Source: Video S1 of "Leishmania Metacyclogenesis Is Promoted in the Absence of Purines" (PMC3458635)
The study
The authors grow Leishmania promastigotes, the flagellated form that lives in the sand fly, and test whether purines such as adenosine, and CGS 15943 (a blocker of mammalian adenosine receptors), affect their growth and their development into the infective metacyclic form. By the paper's criteria, metacyclics have a small body and a flagellum at least twice the body length.

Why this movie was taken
It is the untreated reference in a set of culture movies; the others show cultures given the solvent DMSO or CGS 15943. It shows live L. amazonensis (the study uses strain PH8) at the 72 h endpoint, in a culture started at 2×10^6 cells/ml in Grace's insect medium with 10% FBS, glutamine and penicillin, pH 6.5. Single panel, light microscopy; no fluorescent marker is mentioned. The clip is described as a 10 s video (251 frames, about 25 per second if played in real time, which is not stated). No clock or scale bar; the microscope used for the videos is not stated.

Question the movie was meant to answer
What do the promastigotes in an untreated culture look like, in number, shape, size and motility?

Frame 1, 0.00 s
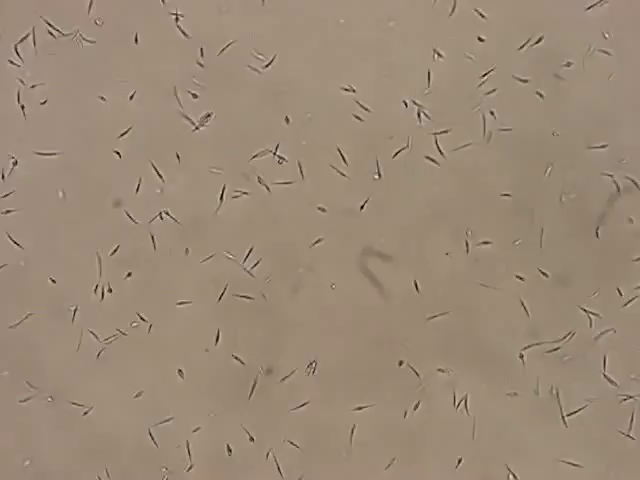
These are Leishmania amazonensis promastigotes, the extracellular form that multiplies in the sand fly gut. A corset of microtubules beneath the membrane holds each cell in a spindle shape, and a single flagellum emerging from the anterior end pulls the cell forward, with waves that in trypanosomatids usually run from tip to base. Leishmania cannot make purines and must salvage them from the medium. As cultures age and nutrients run down, some promastigotes stop dividing and become metacyclics, with small bodies and long flagella. The study asks whether purines and CGS 15943 shift the balance between growth and this differentiation; this untreated culture is the baseline.

At 72 h the population is well populated and mixed in form. Roughly two hundred cells lie scattered across the field, mostly slender spindles, with shorter, plumper bodies and a few rounded ones among them. Some of the short profiles may be cells tilted toward the viewer, and paler ones probably lie out of focus. Several cells touch in pairs or small V-shaped groups, which could be late division, flagellar contact or chance overlap; large rosettes are absent. Flagella are barely resolved, so metacyclics cannot be scored by the length criterion, and motility cannot be judged from one frame.

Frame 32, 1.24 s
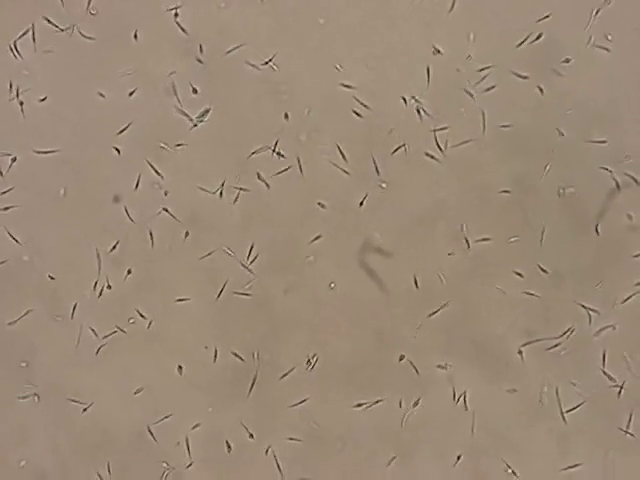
Part of the population is actively swimming, while most promastigotes hold their positions. Toward the top right, one spindle runs three to four body lengths along a smooth curve in 1.24 s; if playback is real time and bodies are about 10 µm long, as is typical, that is roughly 30 µm/s. In the lower middle, another swims nearly two body lengths and turns until it lies beside a neighbour, and others pivot sharply where they are. Because adjacent cells barely shift, flow or drift cannot explain this, and Brownian motion is too slow for such displacements; flagellar beating, powered by dynein motors sliding the axonemal microtubules, is the likely driver. One swimmer alternates between dark and faint, probably as it rolls or moves through the focal plane.

The stationary cells need not be immotile: they may have settled on the glass, be tethered by their flagella, or be beating without net progress.

The newly formed pair shows that chance encounters produce some of the contacts noted earlier, although several V-shaped groups persist and remain ambiguous. Cell number and the mixture of forms look unchanged, as expected over a second.

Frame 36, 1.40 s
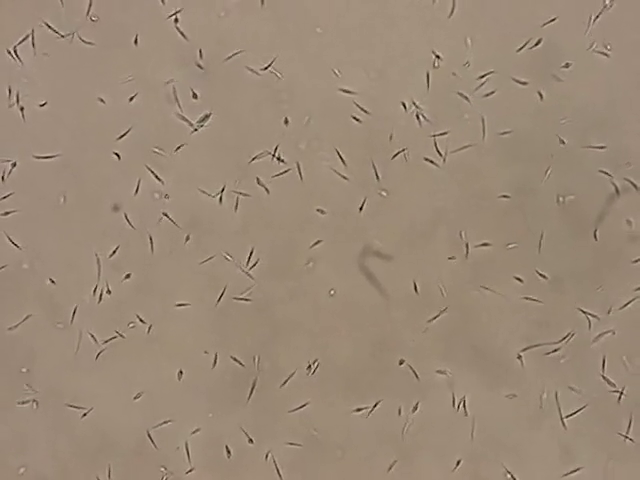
Flagellar beating keeps a minority of promastigotes turning and rolling on a scale of tenths of a second, while the rest stay passive. Right of centre, one cell seen as a short, faint profile becomes a long, thin spindle as it swings into the focal plane. Another, above the middle, turns from oblique to upright and sharpens. In the lower middle, one member of a close pair pivots more steeply against its neighbour; these two swam together within the last second, so they are in loose contact rather than joined as dividing sisters.

Nearly all the cells also shift together by about a quarter of a body length. The blurred strand near the centre, probably dirt in the optics because it also appears in the companion clips, shifts with them, so this is camera shake, not flow or swimming.

Such reorientation changes apparent length within a fraction of a second, so some short, plump profiles may be tilted spindles rather than metacyclics. Density and the mixture of forms are unchanged.

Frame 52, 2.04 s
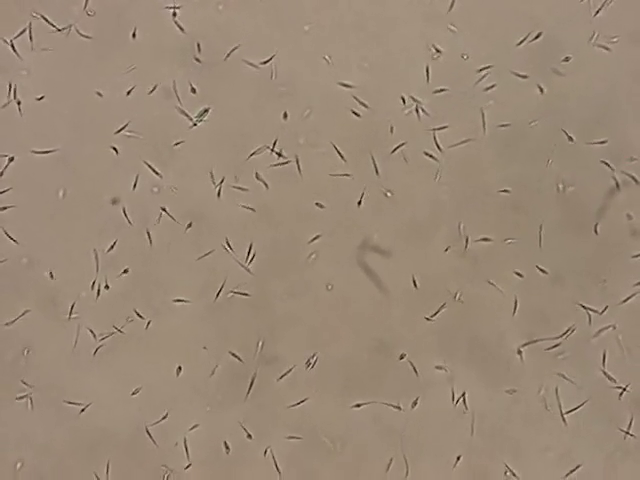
Flagellar beating turns some of these promastigotes nearly on the spot and drives others across the field. The curved run toward the top right continues: that spindle covers nearly two body lengths in about half a second and leaves the field, at roughly 35 µm/s under the same assumptions. In the central cluster, one cell swings from upright to nearly horizontal and pulls away from its neighbours by almost a body length in 0.64 s, roughly 15 µm/s. Just beside it, a cell swings upright while one end stays against its V-shaped group, suggesting a hinged contact, perhaps a flagellum stuck to a neighbour or the glass. A lone cell nearby pivots to horizontal almost on the spot.

The lower-middle pair swings open into an end-to-end arrangement, bridged by a thin strand. This is probably a flagellum or tapered tip, so brief adhesion is possible. Because these two cells swam together earlier in the clip, they are not sisters in late division.

Most cells still hold position, and overall density looks unchanged.

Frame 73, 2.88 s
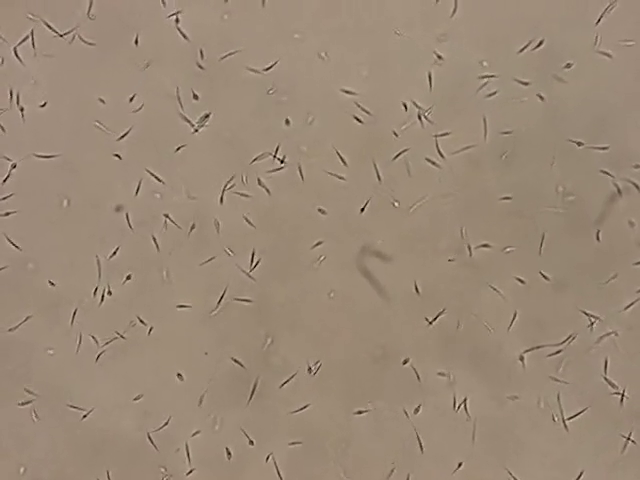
Flagellar beating keeps a few promastigotes turning persistently and lets others break their contacts. Left of centre, a lone cell turns in one direction through roughly 150° in 0.84 s with little net travel, too steady for Brownian motion. It may be held at one point on the glass, or beating asymmetrically: in L. mexicana, an asymmetric base-to-tip beat rotates the cell, whereas the symmetric tip-to-base beat drives it forward (PMC7595685). By contrast, a pale cell right of centre, probably above or below the focal plane, travels more than a body length, so some cells do swim progressively.

The lower-middle pair comes apart: its right-hand member swings steeply down and swims nearly two body lengths, leaving a clear gap. A thin process extends behind that cell, so the earlier strand probably belonged to it. Since the two cells met during this clip, this is a passing contact ending, not sisters separating. Left of centre, another overlapping profile resolves into separate cells, one moving off about a body length.

Most cells hold position apart from a small shared shift, and density looks unchanged.

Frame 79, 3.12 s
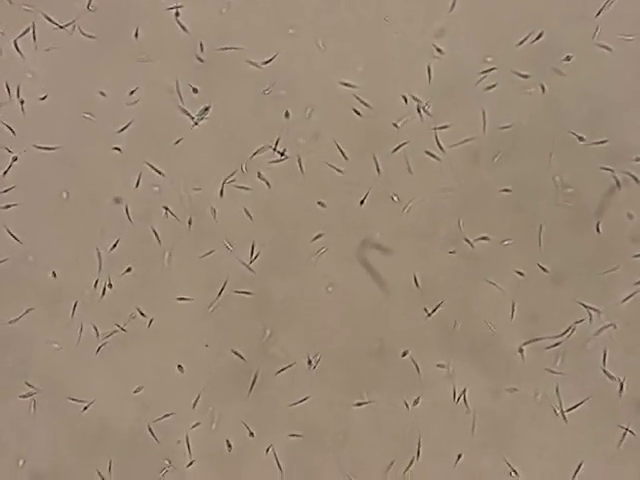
Most promastigotes stay where they are over this quarter-second, while flagellar beating turns a few and carries several forward. In the lower field, right of centre, the cell that left the lower-middle pair swims on past a short neighbour whose tip it had just seemed to touch. It straightens to upright and covers roughly half to two-thirds of a body length, about 20–30 µm/s under the earlier assumptions, a rough figure over so few frames. A spindle coming the other way then meets its leading end. The swimmer has thus touched and left two neighbours and met a third, so end-to-end contact here arises from encounters rather than from sisters parting.

Toward the top left, a curved cell tilts from oblique toward horizontal with little travel. In the lower left, a thin spindle darkens into focus while advancing about half a body length, so it is swimming as well as changing depth.

V-shaped groups and the central cluster persist, so some contacts outlast these movements. Density and the mixture of forms look unchanged, and flagella remain too faint to score metacyclics.

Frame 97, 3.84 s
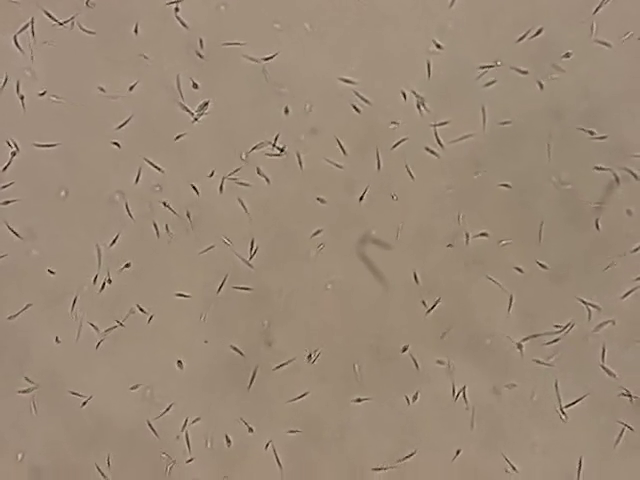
Flagellar beating carries a few promastigotes on sustained runs, rather than only pivoting them in place. Left of centre, a small cell advances steadily by a little more than a body length in 0.72 s, while a pale cell right of centre covers a similar distance in nearly the opposite direction. Opposed paths among stationary neighbours rule out shared flow. With the same real-time and 10 µm assumptions, each moves at roughly 15–20 µm/s, in line with the earlier estimates. In the lower left, a dark spindle passes between its neighbours at a similar or slightly higher speed.

Near the first swimmer, another promastigote rocks from oblique to upright and back. A thin extension at one end is probably its flagellum, though too faint to measure.

By a group of spindles at upper right, a round, refractile body, already compact when the interval began, moves about half a body length and comes to the tip of a spindle. It could be a cell seen end-on or a rounded one.

In the lower field, the swimmer and the spindle it had met draw side by side, cross, and end nearly in line. They came from opposite directions, so this is a passing encounter. Most cells hold position, and density looks unchanged.

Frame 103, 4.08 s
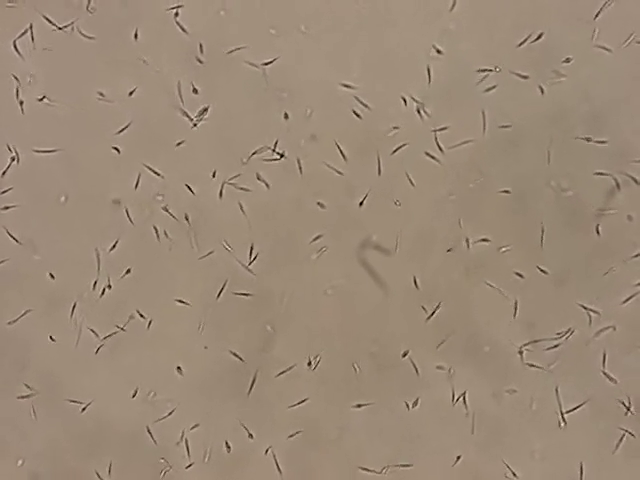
Apparent links between promastigotes now form where cells meet and cross. In the lower-field pair that has just crossed, the left cell, probably the swimmer, moves roughly half a body length outward, beyond the shared shift, while the other swings toward horizontal. A thin, crooked strand seems to bridge them. It may be a flagellum, but a small spindle lay in that gap moments earlier, so a third cell tilting out of focus is at least as likely. As these two approached from opposite directions, late division is not the explanation.

In the long chain at lower right, a nearby cell approaches and its tapered end, or a thin process from the chain, closes the gap. Such groups can therefore gain contacts as well as lose them, though one focal plane cannot prove adhesion.

A small cell in the lower left pivots from nearly horizontal to upright, and a thin cell right of centre rocks between neighbouring frames. Leishmania flagella beat at about 20–25 Hz when swimming forward (PMC7595685), so this frame rate probably misses individual strokes. Most cells still hold position, and density looks unchanged.

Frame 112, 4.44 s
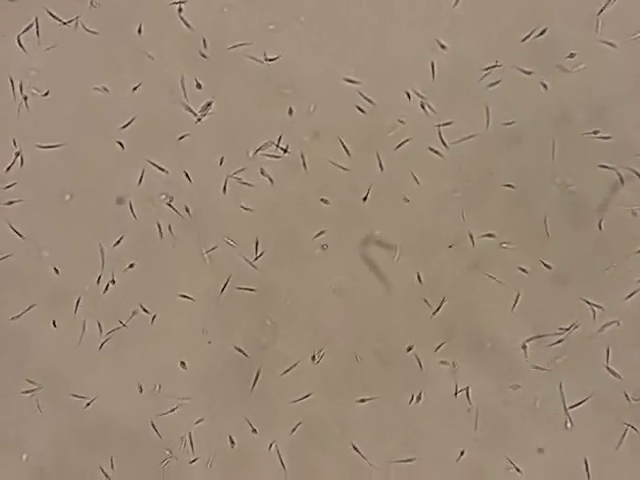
Flagellar beating carries the two lower-field cells apart and opens the link described at 4.08 s. The left cell swings from nearly horizontal to steeply oblique while swimming on, leaving a clear gap before its partner, which barely moves apart from the shared shift. A fine process still tapers from the swinging cell, but a small, pale profile stays behind in the gap, so a third, out-of-focus cell probably made up part of the bridge. This supports a passing contact rather than a tether.

Left of centre, one promastigote rocks repeatedly between oblique and nearly horizontal with little travel, as expected of a cell held at one point or beating without net thrust. Just below it, a pale, thin profile, probably an out-of-focus swimmer, moves about a body length until it crosses a neighbour; under the earlier assumptions that is roughly 25 µm/s.

Near the centre, a pale elongated cell shortens progressively to a small ring, probably by tipping end-on, so roundness need not mean a rounded or dying cell. Most cells hold position, and density looks unchanged.

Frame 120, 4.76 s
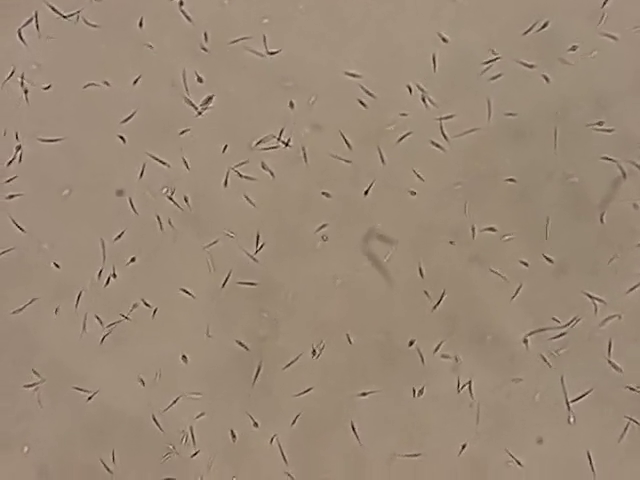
Flagellar beating continues to rock some promastigotes and propel others, and the swimmers pass at several depths. Left of centre, one cell swings from shallow to steep within about 0.12 s, holds there, then tilts partway back with little net travel. This reversal suggests intermittent or asymmetric beating, possibly against a point of attachment.

In the lower middle, a spindle swings more upright while advancing roughly half to two-thirds of a body length beyond the shared drift. Above it, a pale profile moves a similar distance and sharpens, probably swimming up or down into focus. With the earlier assumptions, both travel near 20 µm/s.

The pale swimmer that had crossed its neighbour left of centre now separates from it, so that overlap was probably a passing at different depths or a brief touch, not stable adhesion. The small ring near the centre persists; if it is the cell I called end-on, it has kept that pose, but a rounded cell is not excluded. Most cells hold position, and density looks unchanged.

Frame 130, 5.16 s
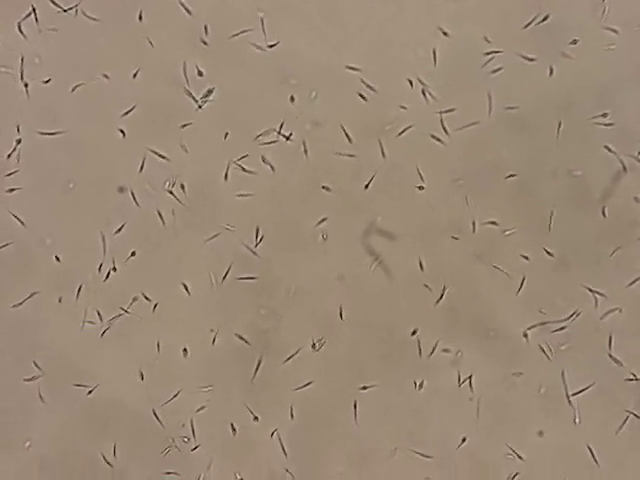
Flagellar beating again produces both directed runs and pivots, and it brings cells together as well as apart. In the lower middle, one spindle swings upright and keeps advancing, covering roughly a body length beyond the shared drift in 0.4 s. With the earlier assumptions that is about 25 µm/s, in line with the faster runs so far. A small cell above the long chain at lower right moves off while fading, probably as it swims out of the focal plane.

Right of centre, a compact, refractile cell closes on a spindle that swings more upright, until the two lie end to end. This looks like a contact forming by movement, not a dividing pair, though adhesion is unproven.

Left of centre, two solitary cells pivot nearly on the spot. The small ring near the centre remains compact, so end-on and rounded are still both possible. The chain and V-shaped groups persist, most cells hold position, and density looks unchanged.

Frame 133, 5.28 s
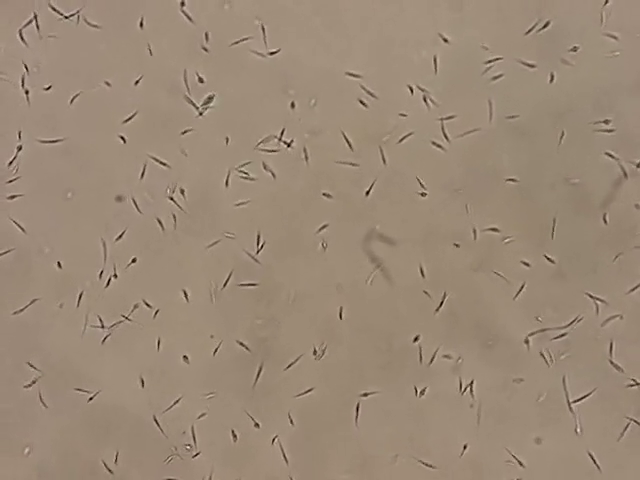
Flagellar beating still acts mainly by tilting and swinging bodies, and over 0.12 s few promastigotes gain ground. Left of centre, a pale, thin profile sharpens into a dark spindle beside a steadier neighbour with little sideways travel, so that cell probably tips or rises into the focal plane rather than arriving from elsewhere. In the V-shaped group below the central cluster, the right-hand profiles spread and a small middle body becomes distinct. Overlapping cells are probably fanning apart, and cytokinesis would be far too slow to explain it.

The lower-middle spindle continues its run, moving roughly a third of a body length against the drift shared by its neighbours. Right of centre, the end-to-end pair formed earlier stays close while its spindle becomes more oblique, which fits a hinged contact but does not prove adhesion.

The compact ring persists without settling whether that cell is rounded or end-on. Most cells hold position, and density looks unchanged.

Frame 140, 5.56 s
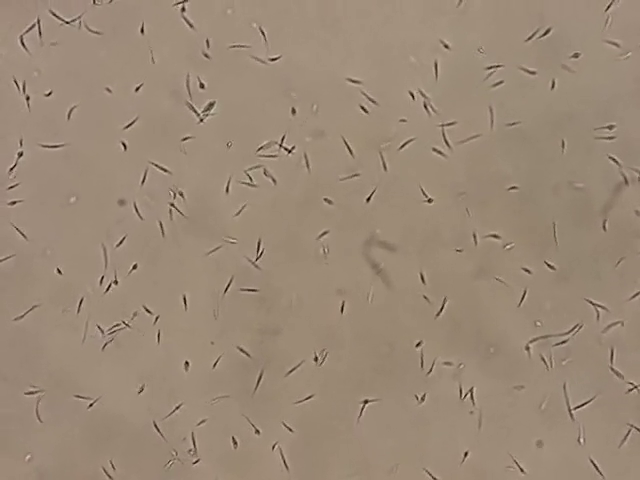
Flagellar beating brings a circling swimmer back to the neighbour it left. In the lower middle, the upright spindle tilts until it touches the horizontal cell it parted from soon after 2 s, having followed a loop about three body lengths across, always turning the same way, at roughly 25 µm/s under the earlier assumptions. Its identity is least certain where it crossed another cell at about 3.5 s. Repeated contact can therefore come from a circular path, without a lasting bond; asymmetric beating or swimming close to the glass could bend the path.

This interval also tests how rounded profiles arise. In the upper half, left of the central cluster, a short upright promastigote becomes a small ring in 0.28 s with almost no travel. That is too fast for a spindle held by its microtubule corset to remodel, so it probably tipped end-on. The ring followed earlier near the centre now looks paler and longer, which favours end-on over rounded if it is the same cell.

Right of centre, the end-to-end pair stays close and its tips appear to meet, strengthening the hinged-contact reading, though adhesion is unproven. Most cells hold position, and density looks unchanged.

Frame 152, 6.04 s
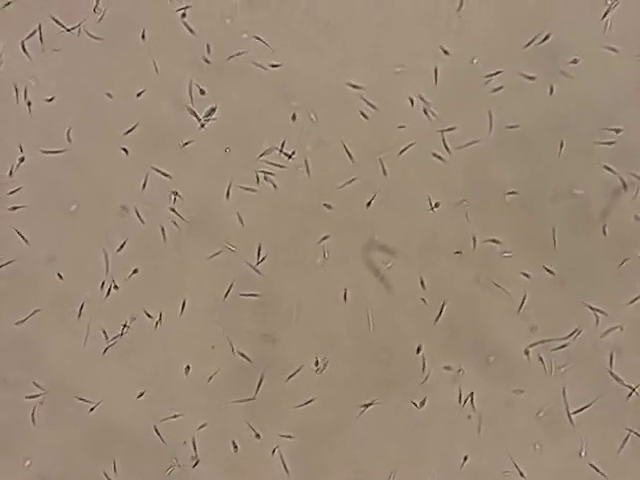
Flagellar beating drives one of the faster runs so far while other cells turn almost in place. In the lower middle, a pale, thin promastigote travels roughly one and a half to two body lengths in 0.48 s and ends as a darker spindle beside another cell, probably as it swims into focus. Under the earlier assumptions that is about 30–40 µm/s. A fine line trails it along the path just travelled. It could be a tapered posterior or a flagellum, but video compression leaves similar residues behind other swimmers, so it cannot show which end leads.

Below the central cluster, a lone cell turns steadily through upright to the opposite slant with little travel. Lower down, a pale curved cell advances about a body length, straightening in profile, until it meets an upright spindle in a V, so swimming can create such groups without division. Right of centre, the spindle in the end-to-end pair swings upright across its partner, again suggesting a hinge. The newer ring stays compact, so its end-on pose can last. Density looks unchanged.

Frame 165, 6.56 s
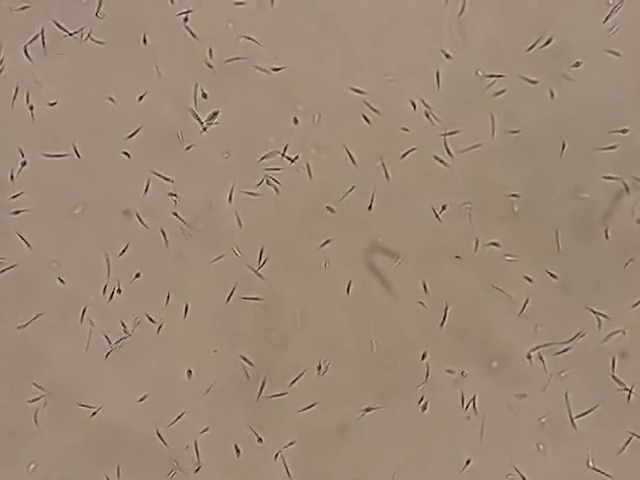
Flagellar beating carries several promastigotes past or away from their neighbours, so many of the contacts are passing encounters. In the lower middle, the horizontal arm of the V crosses the lower end of its upright partner and emerges on the other side, turning the V into its mirror image. It covers about one and a half body lengths in 0.52 s beyond the shared drift, roughly 30 µm/s under the earlier assumptions. Just above, a pale cell also appears to pass its steadier neighbour. At lower left, one member of a pair leaves against the drift at about 25 µm/s. None of this resembles cytokinesis.

Other contacts last while their angle changes. The end-to-end pair right of centre, lately crossed, opens into a V but stays close, again fitting a hinge. Another V, lower down, folds until its two short bodies lie nearly parallel.

Below the right-hand chain, a thin process extends; it could be a flagellum or a slender cell sliding out. The newer ring pales, probably through a focus change. Most cells hold position, and density looks unchanged.

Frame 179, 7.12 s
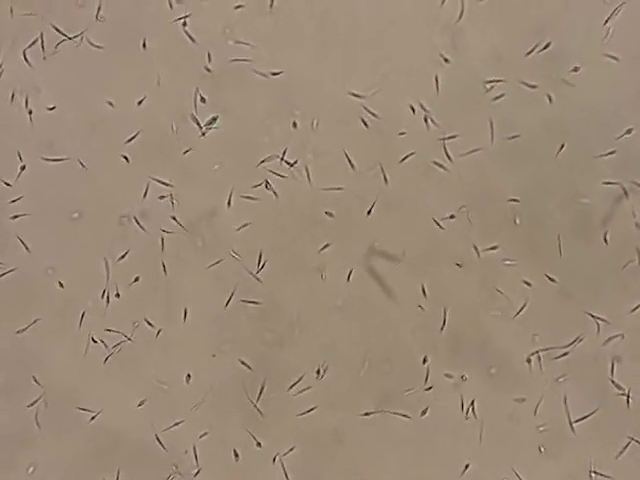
Flagellar beating makes contacts and also breaks one I had read as hinged. Right of centre, the V-shaped pair formed at about 5.16 s opens until a gap separates its bodies, while the compact member shifts toward a pale curved neighbour; any adhesion was weak.

In the lower middle, a thin swimmer covers about one and a half body lengths until it crosses a steep spindle, at roughly 25 µm/s under the earlier assumptions. Above centre, a pale cell swims in and meets a spindle's tip, ending up looking like its flagellum. Some thin processes I called flagella may therefore have been neighbouring cells.

One spindle right of the central cluster turns horizontal, advances about two-thirds of a body length in 0.28 s, then stops, so propulsion can be intermittent. To its left, a lone cell rotates roughly 100° in the same sense as the turning cell at 6.04 s, probably the same one. The newer ring shifts half a body length beyond the drift, suggesting a motile cell, though floating debris is possible. Density looks unchanged.

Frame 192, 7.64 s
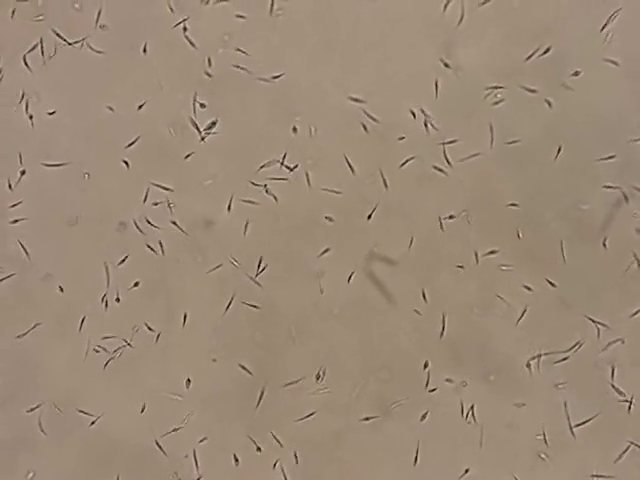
Flagellar beating separates some promastigotes and brings others side by side, so the groupings keep turning over. Left of centre, two spindles lie in tandem until the rear one, which had swum up from the lower left over about two body lengths in the previous half-second, advances about a body length in 0.52 s and swings beside its partner. They form a V before ending nearly parallel, an arrangement that could pass for dividing sisters in a still. In the lower middle, the right member of an end-to-end pair swings from nearly horizontal to steep and travels roughly one and a half body lengths away, about 30 µm/s under the earlier assumptions. This repeats the departure seen by 2.88 s, from the same neighbour and along the same curve, so the circling swimmer is starting another circuit.

The crossing swimmer there no longer overlaps the steep spindle, so that contact was brief. Above centre, the pale extension at the spindle's tip has gone, consistent with a passing cell, though a flagellum leaving focus is possible.

At left, a spindle becomes a thin line ending in a refractile loop, then a small open arch, within about 0.3 s. It may be tipping toward end-on or bending. Most cells hold position, and density looks unchanged.

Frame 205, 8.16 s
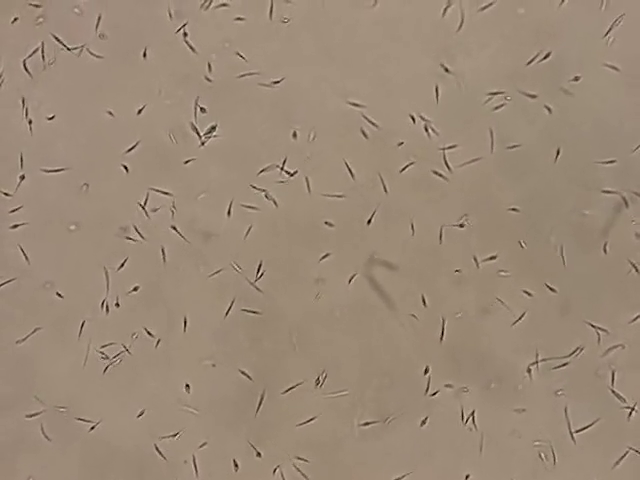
Flagellar beating dissolves two side-by-side pairs of promastigotes and builds new ones from the same cells. Left of centre, two spindles each leave a neighbour and advance about a body length in 0.52 s, at roughly 20–25 µm/s under the earlier assumptions. One ends against the lower tip of an upright spindle, while the other draws close beside the first one's former neighbour. Partners therefore exchange within half a second, so lying parallel here says little about sisterhood.

At the far left, a cell swings from steep to shallow by about 7.9 s until one end meets the thin tail of a neighbour, and then stays there. In the lower middle, a pale cell moves up to the tip of a horizontal spindle; contact in depth is unproven.

The small arch at left keeps its open, refractile form, so a bent cell and one tipped out of the focal plane both remain possible. Most cells hold position, and density looks unchanged.

